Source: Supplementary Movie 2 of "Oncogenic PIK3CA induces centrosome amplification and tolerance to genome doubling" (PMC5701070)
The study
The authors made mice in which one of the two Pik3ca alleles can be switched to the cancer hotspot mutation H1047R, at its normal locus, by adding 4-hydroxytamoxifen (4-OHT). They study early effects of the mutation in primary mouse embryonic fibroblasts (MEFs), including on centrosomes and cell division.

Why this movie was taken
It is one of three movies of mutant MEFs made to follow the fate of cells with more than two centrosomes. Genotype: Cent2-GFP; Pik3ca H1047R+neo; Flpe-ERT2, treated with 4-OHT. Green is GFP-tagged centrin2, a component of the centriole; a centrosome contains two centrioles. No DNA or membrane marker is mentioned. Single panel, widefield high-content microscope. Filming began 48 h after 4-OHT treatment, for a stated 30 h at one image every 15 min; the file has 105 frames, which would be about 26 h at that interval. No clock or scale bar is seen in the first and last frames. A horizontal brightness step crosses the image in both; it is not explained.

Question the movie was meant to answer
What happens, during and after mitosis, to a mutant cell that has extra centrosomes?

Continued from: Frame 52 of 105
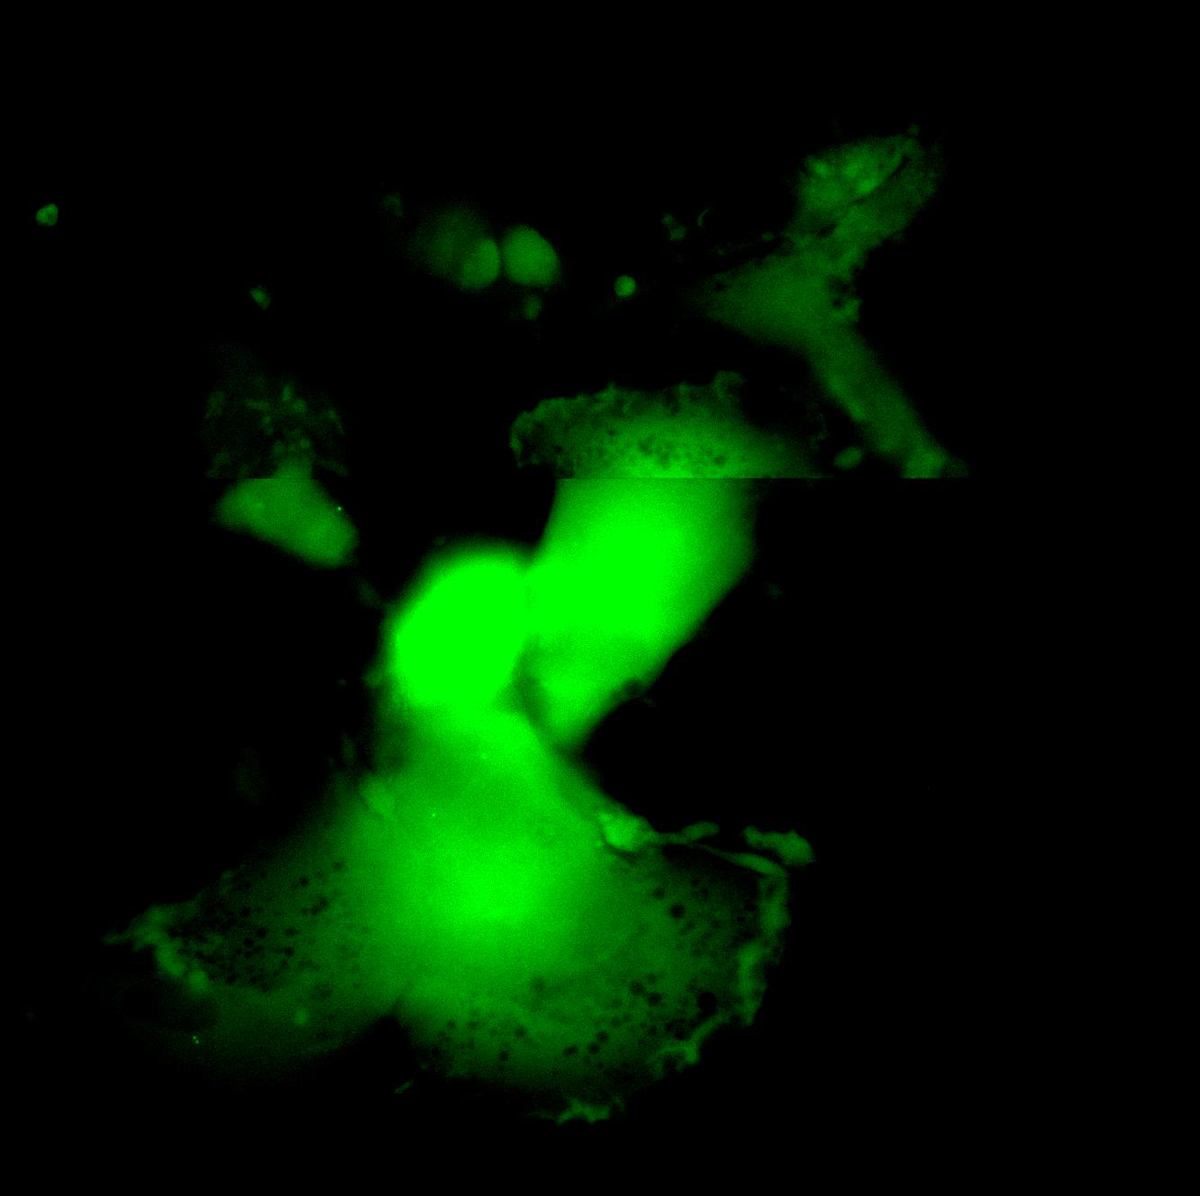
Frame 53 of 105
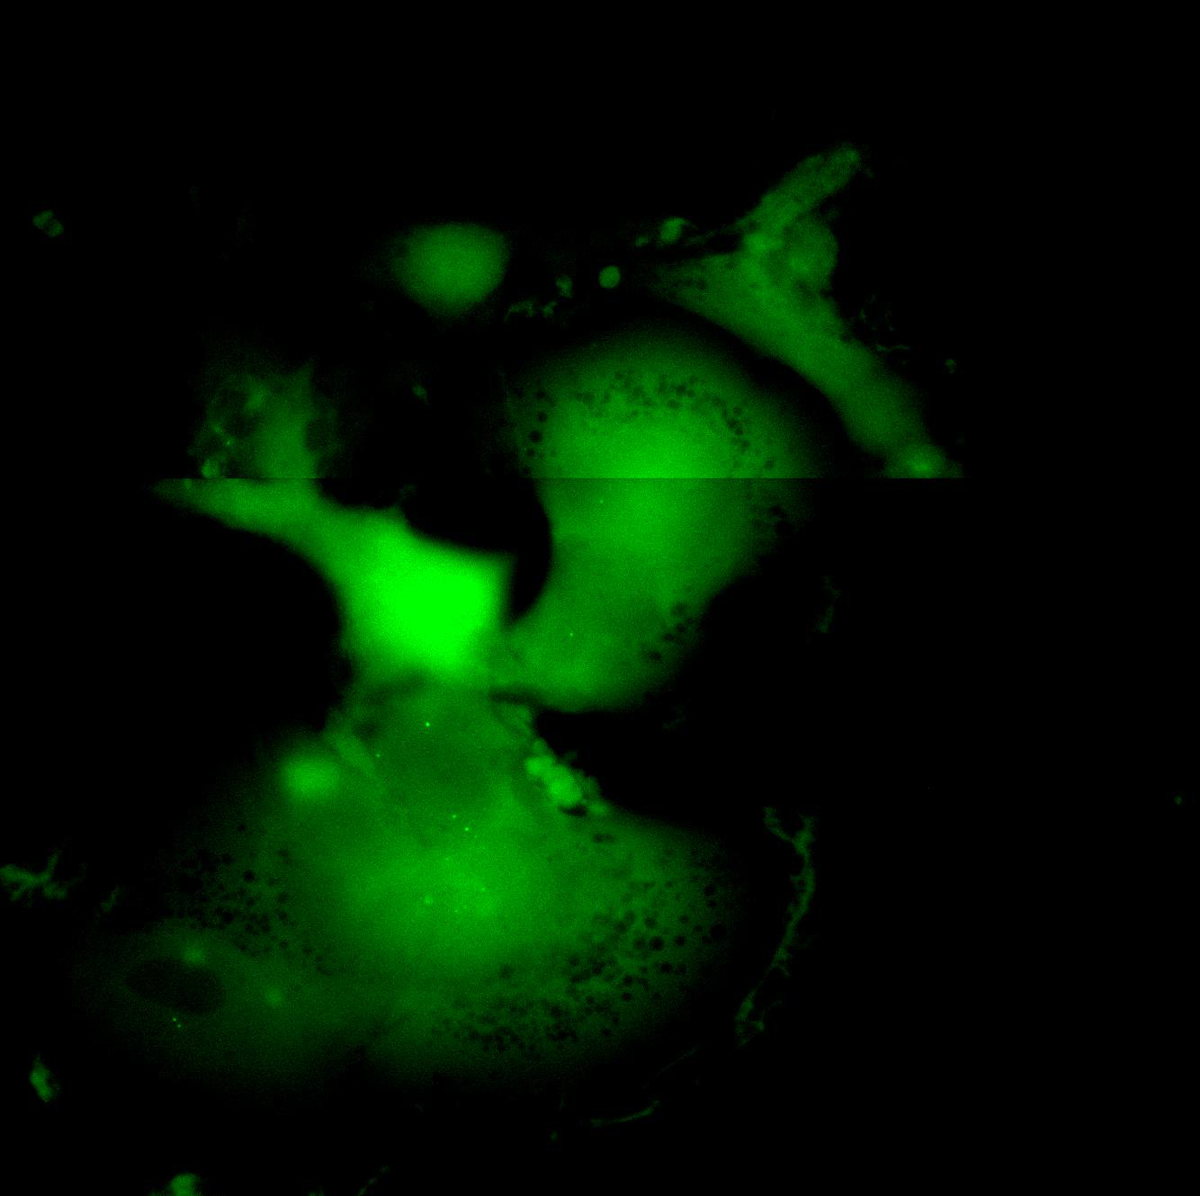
The mutant cell's division products are now re-spreading as three bodies, supporting a three-way split. The small lobe, which the last note could not tell from the lower body, now meets it at a darker boundary and has changed from a ball to an angular cell with a long process of its own. That process reaches the GFP-bearing piece that lay beside it. It may have grown along a surviving tether, or overlap that piece, which could be a neighbour. The lobe's nucleus is unseen, and abscission remains unproven.

The two larger daughters flatten quickly and dim as they thin, as expected when cortical tension falls and adhesions re-form. Roughly eight centrin2 puncta now show in the lower daughter, scattered singly and in pairs, with at least two in the upper. The lower daughter therefore probably inherited extra centrosomes, but the small one is still saturated, so the split cannot be counted. A GFP-poor zone near the lower daughter's puncta may be a re-forming nucleus.

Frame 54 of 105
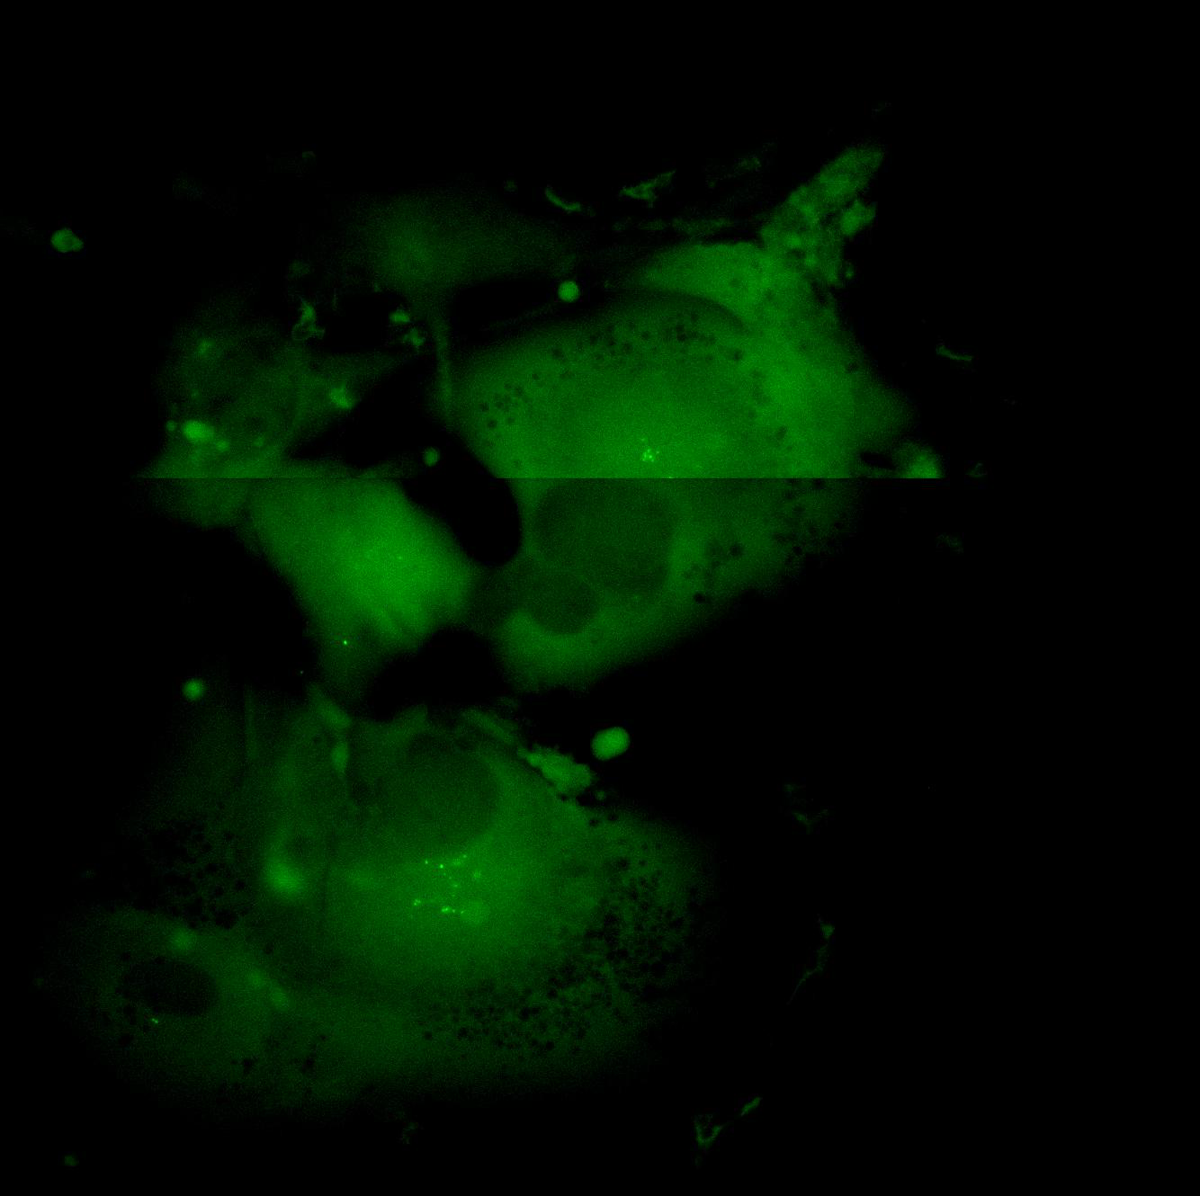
The mutant cell's products have returned to interphase, and their nuclei show that the division was abnormal. The two larger daughters have re-formed GFP-poor nuclei as sealed envelopes again exclude most centrin2-GFP. The lower one has a single large nucleus, confirming the zone suspected earlier. The upper one has a large nucleus with a smaller one beside it, as expected when a multipolar spindle leaves separate chromosome masses in one cell. A deeply lobed nucleus is possible, since DNA is unlabelled.

Extra centrosomes went to the lower daughter and probably to both: more than ten puncta lie beside the lower nucleus, while the upper ones form a single knot beside the nuclei, too tight to count. Microtubule motors probably regathered them, and thinning cytoplasm made them easier to see.

The small body has flattened and largely separated from the lower daughter, but a faint strand may still link it to the upper one. It shows few puncta and no clear nucleus, so it could be a third daughter or an anucleate fragment.

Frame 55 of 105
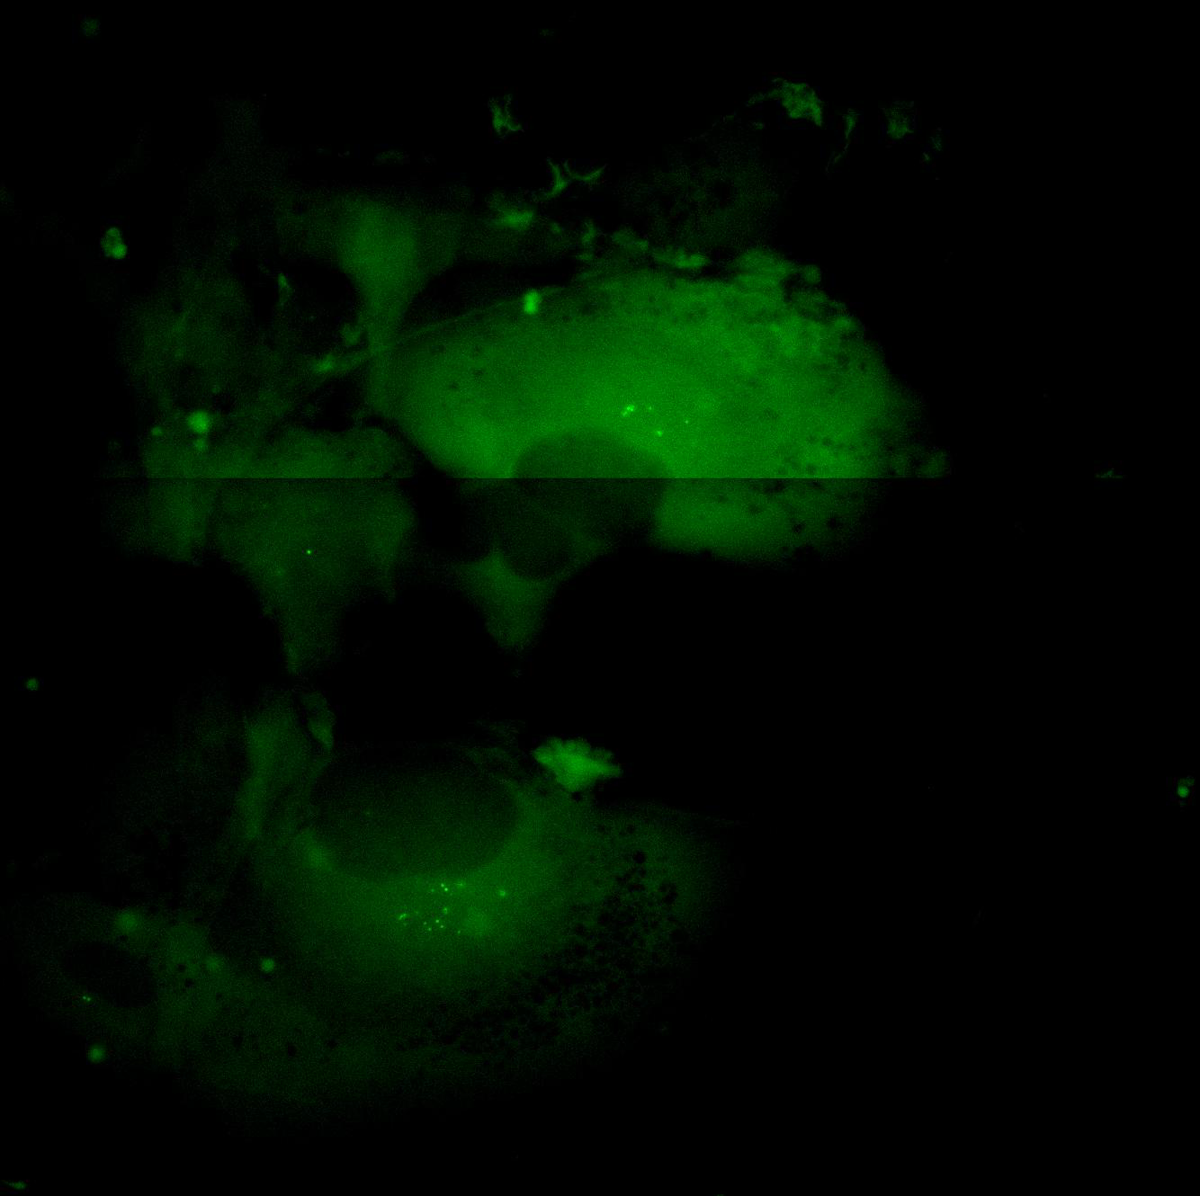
The upper daughter is polarising and pulling away from the division site. It withdraws the broad margin behind its nuclei to a short triangular tail, probably by myosin contraction and adhesion release, so the nuclei now sit at its rear edge with most of the cytoplasm ahead. Its large and small nuclear bodies stay side by side, supporting an abnormal nuclear outcome rather than a passing fold. Its centrin2 cluster loosens into a bright group and several separate puncta, so the regathering I described was reversible.

The lower daughter's nucleus becomes a larger, wider oval, probably as chromatin decondenses, nuclear import continues and spreading flattens it. More than ten puncta stay beside it, on the side away from its sister.

The small body thins, and its strand to the upper daughter is no longer evident, though this does not prove abscission. It shows one bright centrin2 dot and still no clear nucleus despite thinning, which favours an anucleate fragment over a nucleated third daughter; overlap with a neighbour could still hide one.

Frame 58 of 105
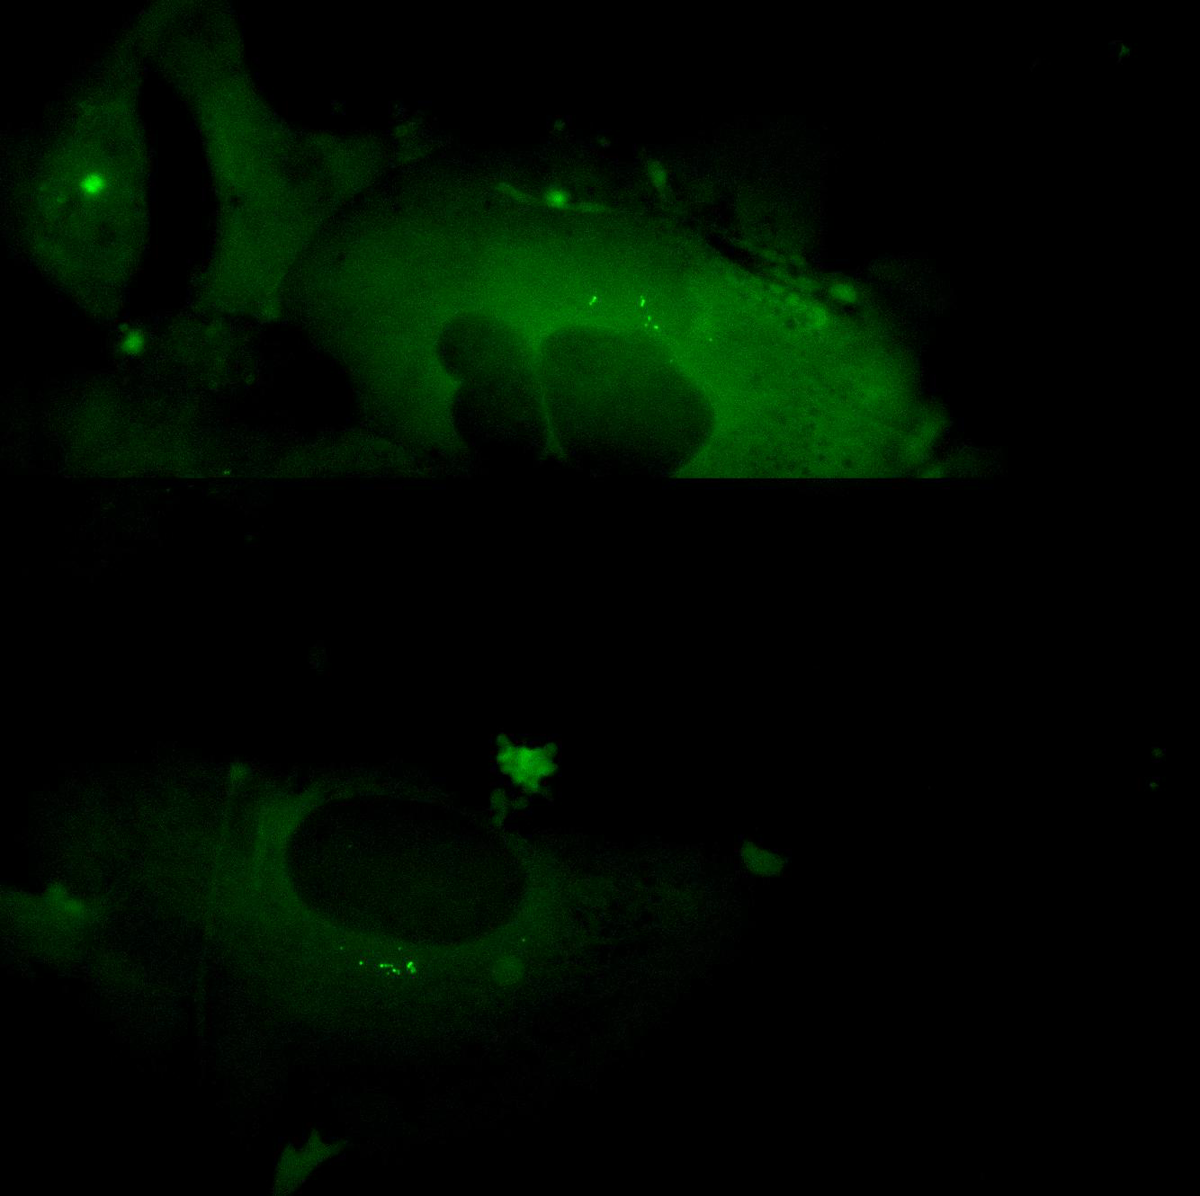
The upper daughter is settling into interphase with abnormal nuclei, now clearer as it moves away from its sister. Over about 45 min, at least two sizeable GFP-poor bodies appear, separated by a thin strand of centrin2-GFP cytoplasm, and one is notched into unequal lobes. My earlier "large nucleus with a smaller one" was therefore too simple. Envelope re-forming around separate chromosome groups after multipolar segregation would produce this; cytokinesis failure between two poles could also leave two nuclei in one cell. Without DNA label, a hidden connection remains possible.

The lower daughter keeps one large, oval nucleus that enlarges slightly, so nuclear reassembly differed between the sisters. Its extra centrosomes gather from a scattered cloud into a row near the nucleus, while the upper daughter's spread into separated pairs and single puncta. Motors probably rearrange inherited centrioles in both.

The small body largely disappears below the darkened brightness step, so its loss cannot be read as death or fusion.

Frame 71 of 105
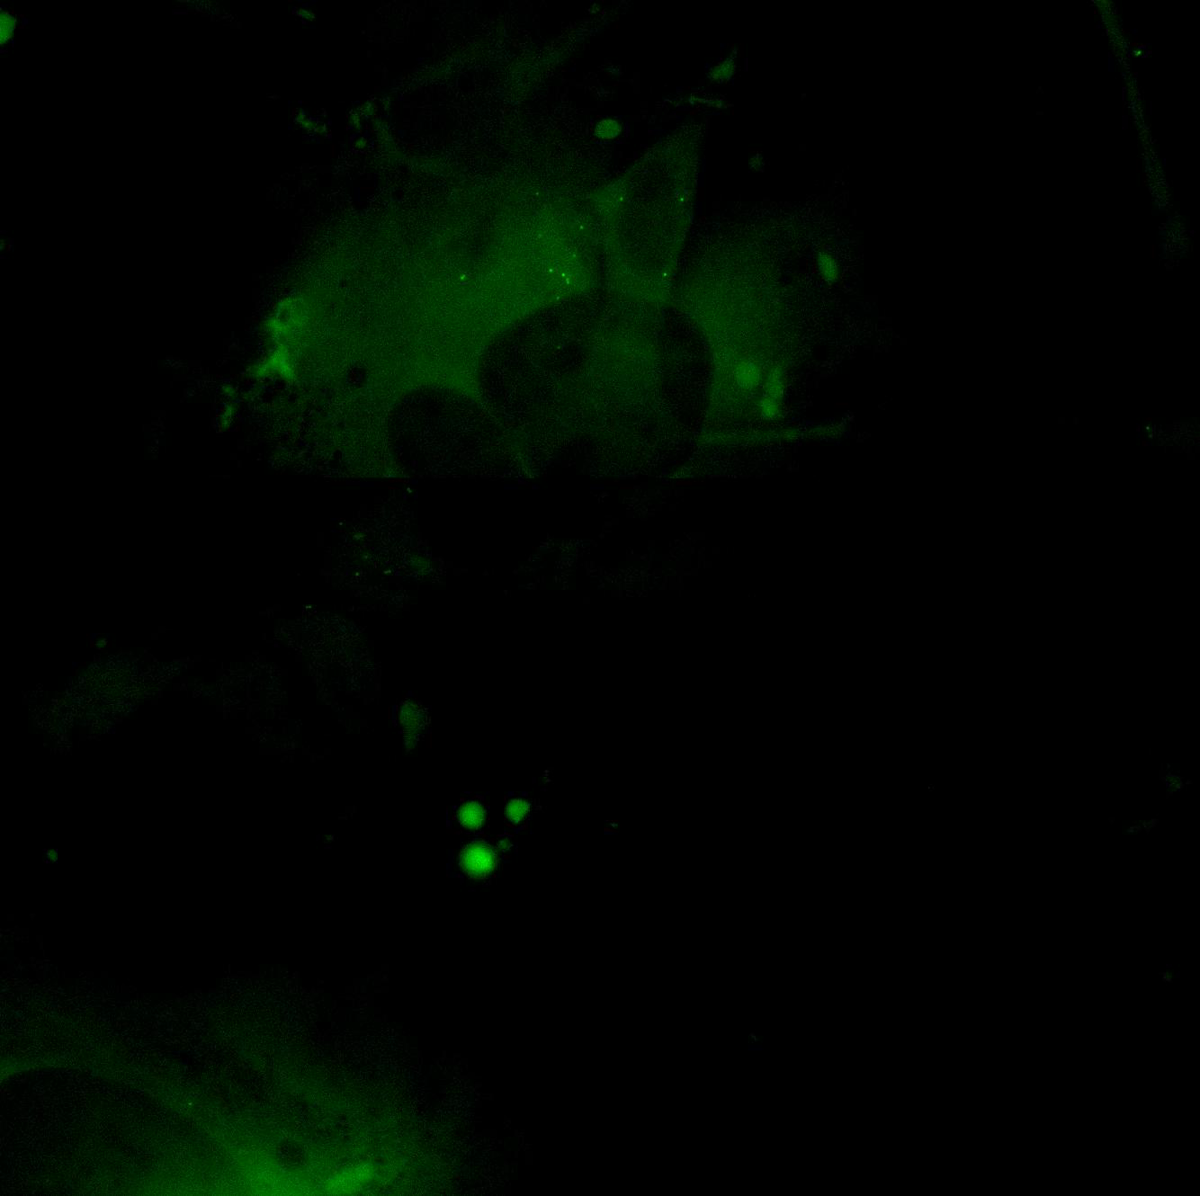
Both large daughters survive in interphase for about 3 h 15 min and crawl apart, with no bridge visible between them. This supports completed abscission, although the dark band could hide a thin one. The upper daughter keeps its abnormal nuclei: once briefly clear of the brightness step, a two-lobed body shows a nearly complete outline beside a larger one, with cytoplasm between. That makes transient folding unlikely and favours separately sealed envelopes. The larger body expands, probably through nuclear import and flattening.

The upper daughter's extra centrosomes disperse into about ten or more scattered puncta, while the lower daughter's row splits into groups along its nuclear rim before that cell partly leaves the field. Neither daughter re-enters mitosis.

A slender neighbour slides across the upper daughter, so the paler band over its nucleus is probably overlap rather than envelope breakdown, and some nearby puncta may be the neighbour's.

Between the sisters, a knobbly GFP-bearing piece briefly extends a process, then breaks into smooth spheres, as a dying cell or anucleate fragment might; its origin is uncertain.

